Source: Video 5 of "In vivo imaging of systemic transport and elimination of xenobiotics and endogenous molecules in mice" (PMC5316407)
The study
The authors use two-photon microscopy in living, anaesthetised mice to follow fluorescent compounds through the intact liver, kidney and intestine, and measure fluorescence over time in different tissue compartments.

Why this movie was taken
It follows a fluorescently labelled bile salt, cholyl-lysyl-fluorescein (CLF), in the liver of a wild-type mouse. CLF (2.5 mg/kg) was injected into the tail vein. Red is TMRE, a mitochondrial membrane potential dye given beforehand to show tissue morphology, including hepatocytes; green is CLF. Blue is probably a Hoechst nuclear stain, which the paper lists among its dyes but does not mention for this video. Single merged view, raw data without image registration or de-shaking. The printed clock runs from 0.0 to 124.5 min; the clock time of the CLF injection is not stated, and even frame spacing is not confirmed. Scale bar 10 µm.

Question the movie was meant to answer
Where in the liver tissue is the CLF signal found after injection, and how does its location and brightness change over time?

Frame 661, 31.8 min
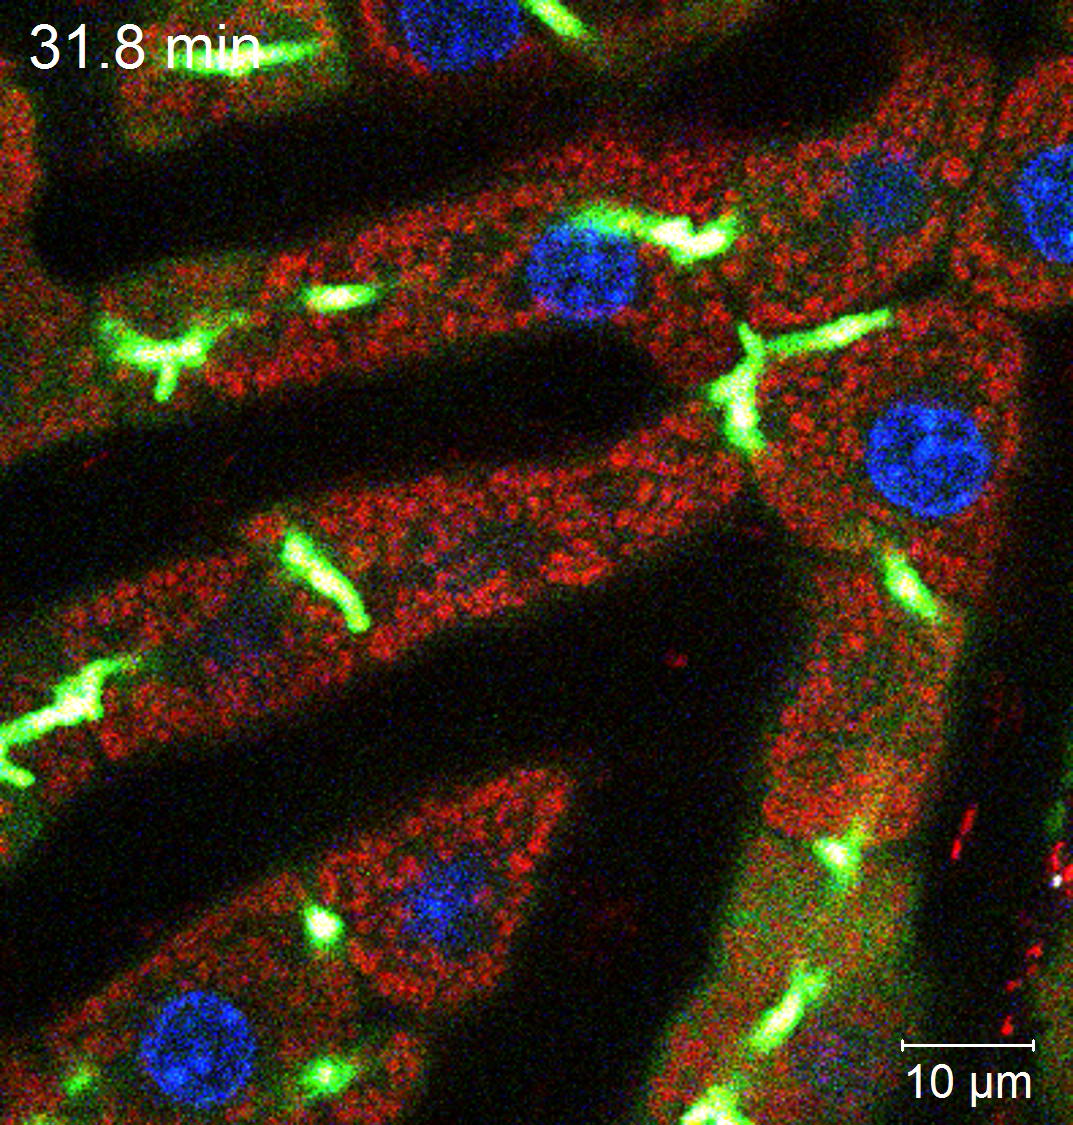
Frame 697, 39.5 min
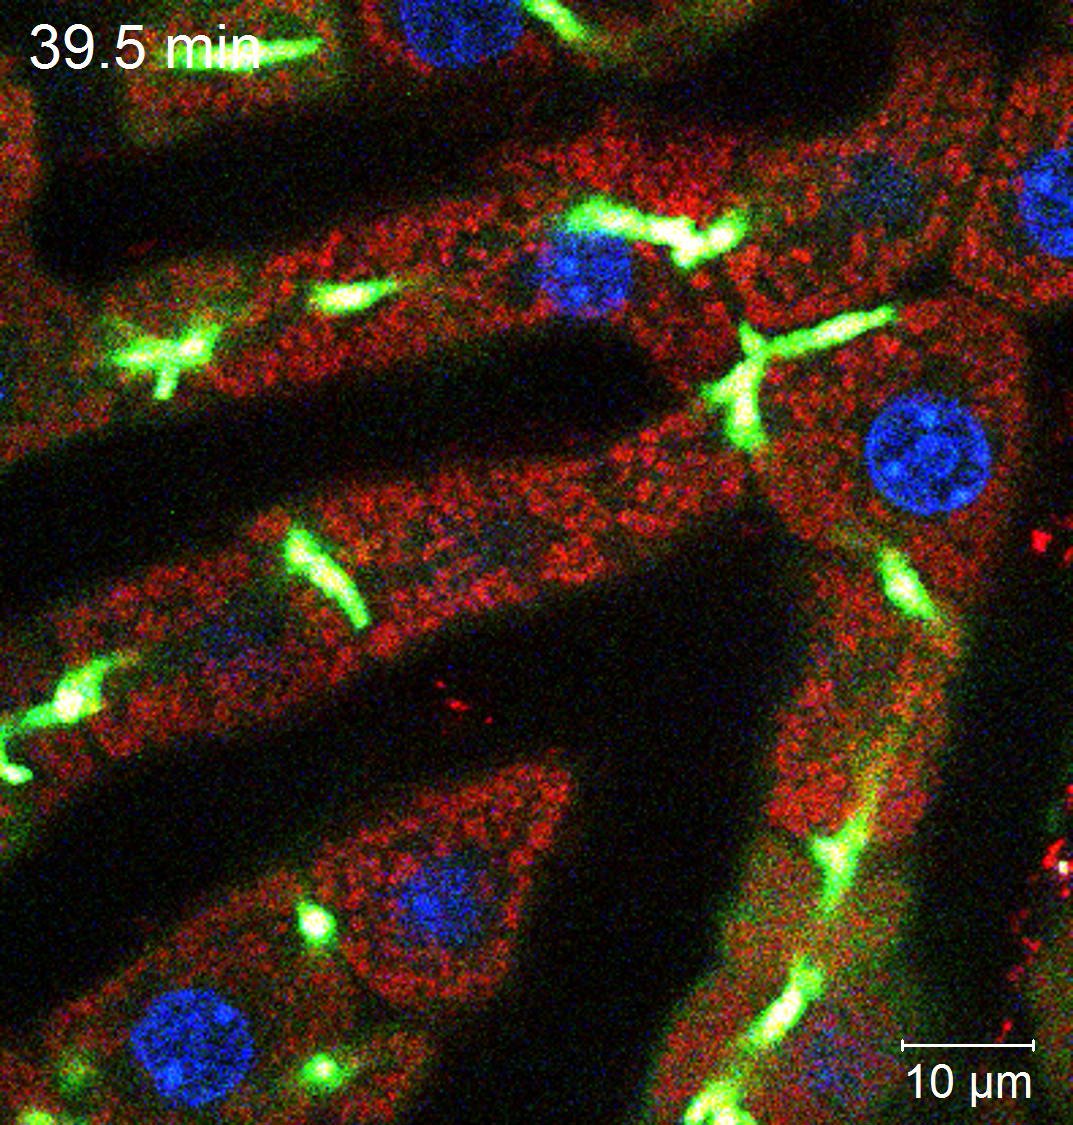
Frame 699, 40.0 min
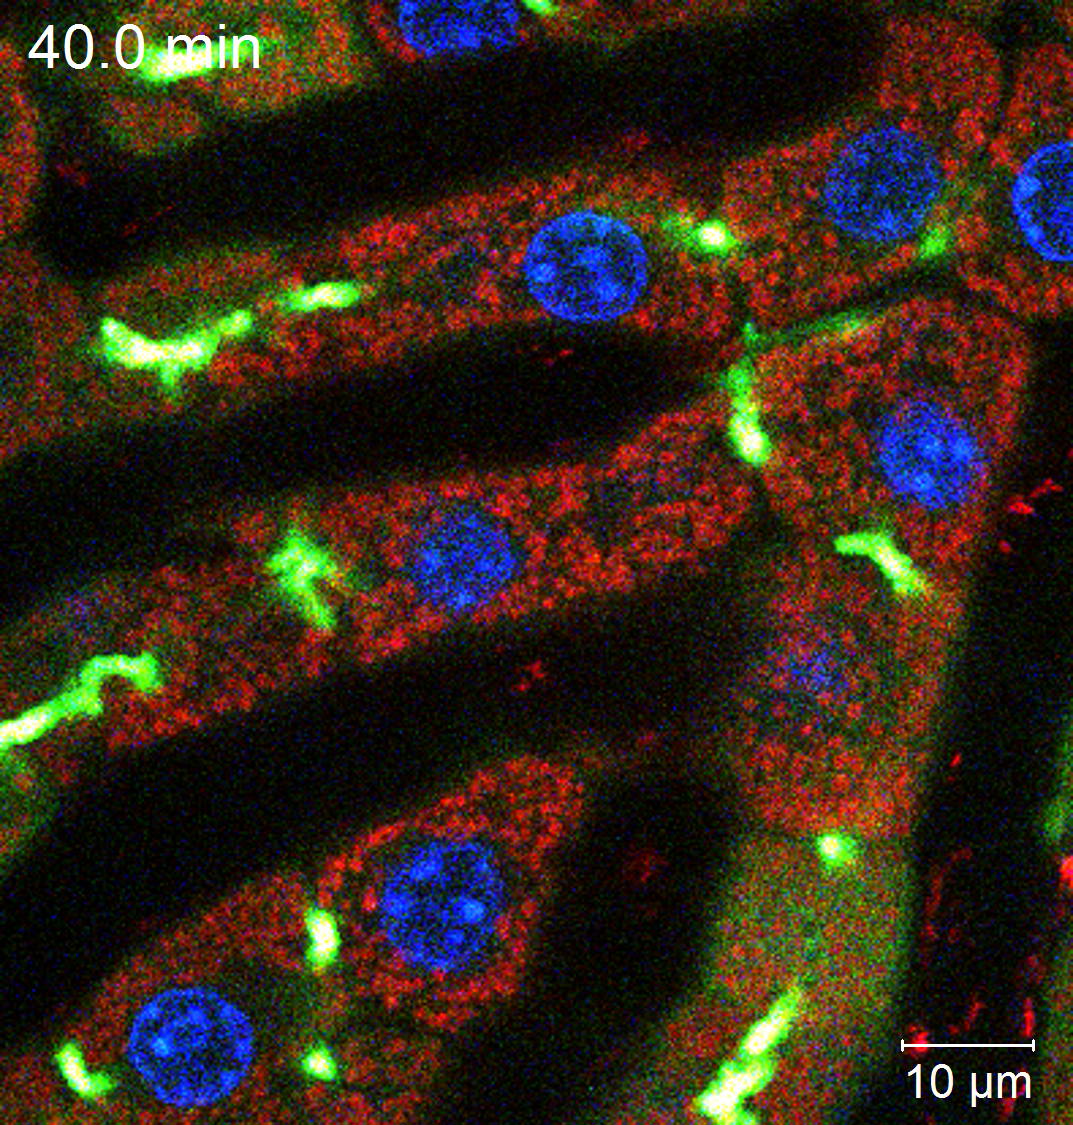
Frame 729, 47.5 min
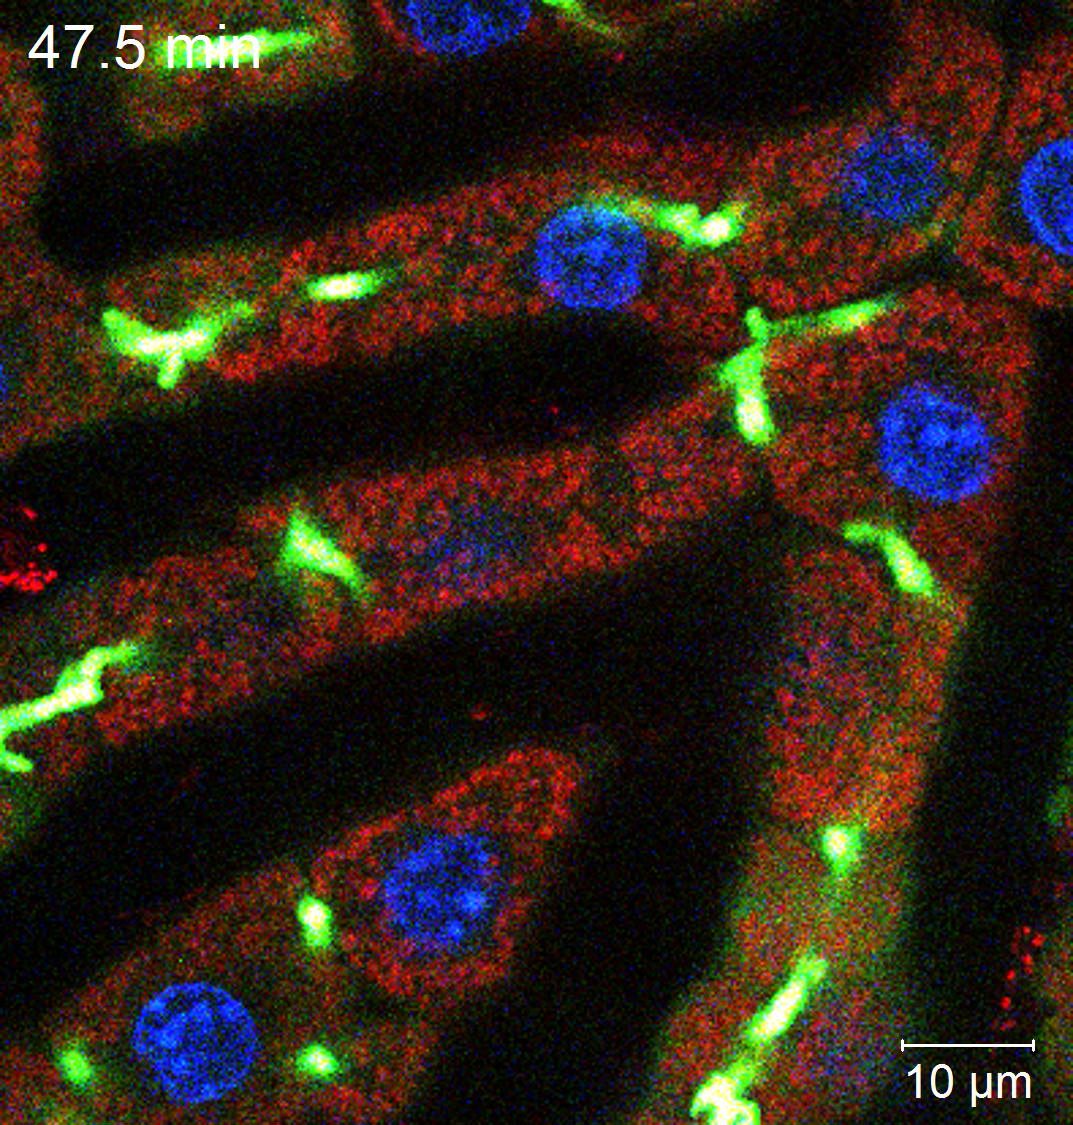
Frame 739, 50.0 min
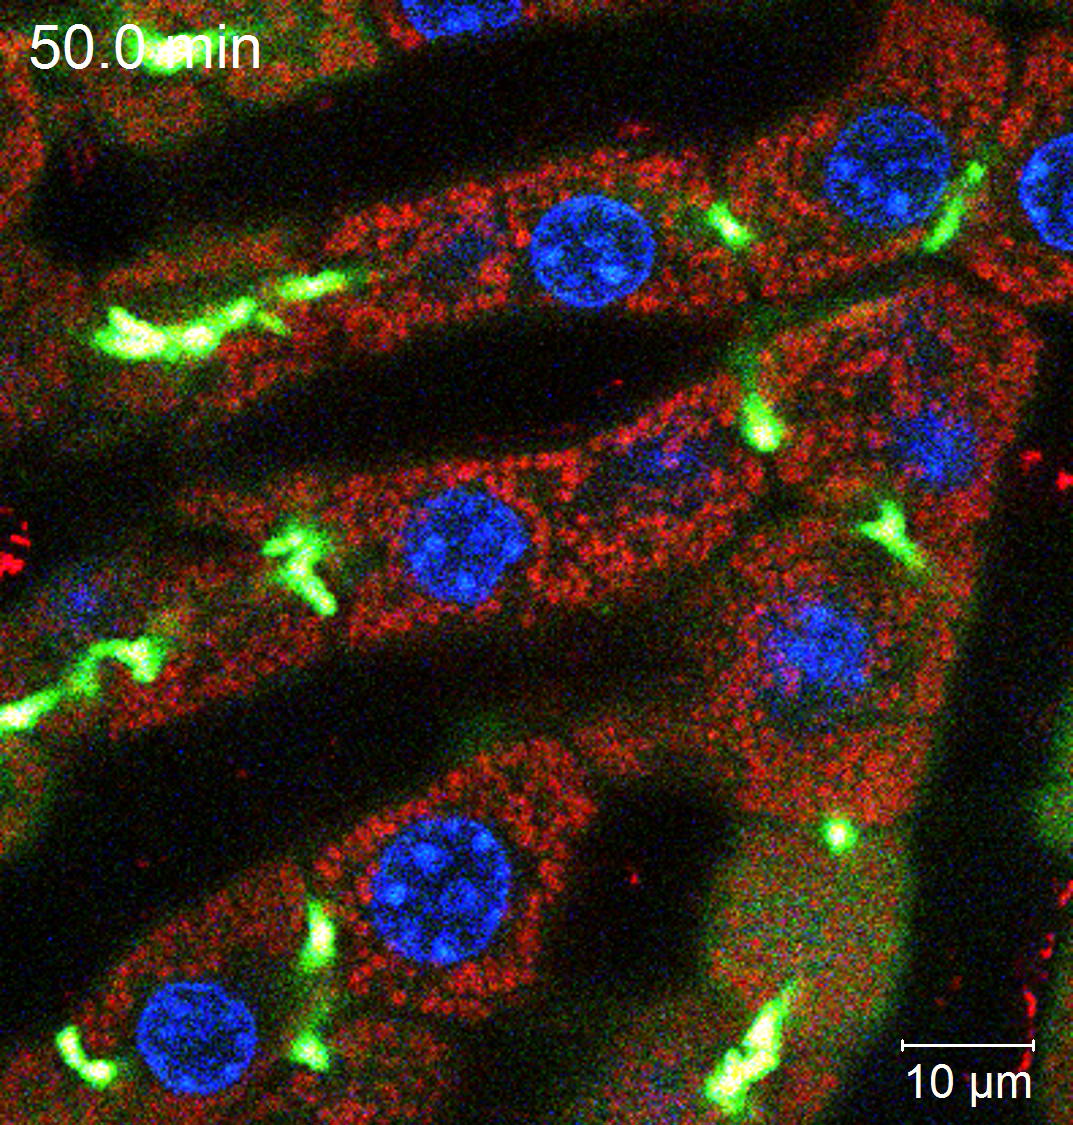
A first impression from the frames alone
Two canaliculi on the same hepatocyte clear CLF at very different rates. At 31.8 min both lumens are full. At 111.5 min, a similar depth by the nuclei, the branched junction and upper-border tube are still long and bright, while the curved lumen beneath the same cell is a small remnant. It stays so at 124.5 min. The lower canaliculus is already thinner at 85.5-99.5 min, when that cell's nucleus has not moved far out of plane. One cell supplies part of both lumens, so its cytoplasmic content cannot alone set the difference. Inference: export by the partner cell, position in the network, local resistance to diffusion or flow, or binding in the lumen may set clearance segment by segment. Known from other work (PMC7527507): small molecules in mouse canaliculi move mainly by diffusion, which could leave slow pockets. A tilt of the focal plane is the main alternative.

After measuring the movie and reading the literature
Neighbouring bile channels empty at different times
In one living mouse liver, two bile channels bordering the same liver cell lost visible dye on different schedules: one stayed almost full until about 80 minutes and then shrank fast, while the other shrank steadily, but the saturated single-plane movie cannot say whether dye left or the channel narrowed.

What cannot be tested comes first. The movie is one plane in one mouse, with no z-stack and clipped canalicular signal, so lumen volume, dye content and mechanism are out of reach. One test also came out weak: projecting over focus jitter leaves the two lumens equal at a low threshold (0.38 and 0.38) and separates them only at high ones (0.21 vs 0.38).

CLF passes from blood through hepatocytes into canaliculi. The first reader saw two canaliculi on one rounded hepatocyte, both full at 31.8 min, one a remnant at 111.5 min.

The pixels support a narrower form. The curved lumen falls from a median 356 px of bright area to 50, the branched junction from 460 to 156. Focus is the main worry, so I matched frames by five nuclear measures. From 60-84 to 108-125 min the curved lumen fell more than the junction in 16 of 16 matched late frames, keeping 22% against 58%; the lumen below kept 53%. A simple tilt cannot easily pick out the middle one. Early on, the curved lumen never dropped below 269 px at any depth sampled; late it never exceeded 76.

Three corrections. The upper-border tube is not spared. The two lumens are not two classes: all 12 segments lose area, in a continuum, and the curved lumen is lowest in only 5 of 16 matched frames. And the rates are not fixed. From 26-52 to 60-82 min the curved lumen fell more than the junction in 0 of 24 matched frames; slopes with block-bootstrap intervals also reverse at about 80 min. Frames are not independent, and this is one pair.

What is lost is unknown. The curved lumen narrows in apparent width from 3.2 to 1.0 µm and dims; emptying and narrowing look alike near the optical limit. The junction's clipping can hide its dye loss. Partner export, network position, resistance and binding are untested. The argument that the shared cell alone cannot set the difference is sound only if the difference is real, and each lumen has other suppliers.

The source paper plots one canalicular curve to 40 min, flat near 4000 units, and its table note reports no detected decrease within 105 min. Bright area in this movie does decrease, so that note may come from a saturated region. Its Figs 3 and 4 and the supplement show no segment comparison. The nearest other work describes diffusion in canaliculi and zonal toxin clearance. My search covered open papers only.

Verdict: a probable local difference between two lumens of one cell, at about 70%, mechanism untested. Unsaturated z-stacks over two hours would settle it.

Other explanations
1. Focus or tilt alone, about 20%. FOR: plane moves; A2 follows depth; maximum projection B 0.38 = A 0.38 at threshold 80. AGAINST: 16 of 16 matched frames; B small at no early depth. Maximum projection can also be inflated for small lumens by residual misalignment (inference).
2. Local narrowing or collapse rather than faster dye loss, about 35% as the main part of a real change. FOR: B 3.15 to 1.01 µm. AGAINST: it also dims, but a lumen near the optical limit would dim too.
3. Clipping, certain contributor: dye loss in A may be hidden, so true dye ratios are unknown.
4. Bleaching alone, <5%: the same field gives E 0.82 and B 0.22.
5. Position gradient: not found; Spearman with y -0.11 (p 0.73), x -0.35 (p 0.26), n=12.
6. Partner-cell export, binding or resistance: untested.

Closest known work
PMC5316407 (passages and Figs 3, 4 opened), nearest: same movie, one canalicular curve, no decrease reported. New here: area loss in 12 of 12 segments, and a reversing order in one pair.
PMC7527507 (opened, highlight of Vartak 2020): diffusion, no measurable directed flow in mouse canaliculi; no clearance by segment. The Vartak paper itself was not found.
PMC8166722 (passages): aflatoxin B1 hepatocyte half-life 63 min pericentral vs 9 min periportal, canaliculi 48 min; local differences, but zonal, not adjacent lumens.
PMC4743477 (opened): canaliculi swell and collapse in culture; supports the calibre rival.
PMC5341010, PMC10481669 (passages): nothing on segment clearance in the passages read.

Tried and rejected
Raw early-late comparison as proof (depth differs). Nuclear-image correlation of late with 26-52 min frames (about 0.8). Peak as concentration (clipped). Red bleed-through as unsaturated proxy (mixed with TMRE). Position gradient (none). Cytoplasmic CLF as predictor (TMRE bleed). Maximum projection as confirmation (came out weak or equal at low threshold). Dextran movie as repeat (still filling). Claim that the upper tube stays full (falls to 0.27-0.40 at matched depth). Claim that B is uniquely fast (lowest in 5 of 16).

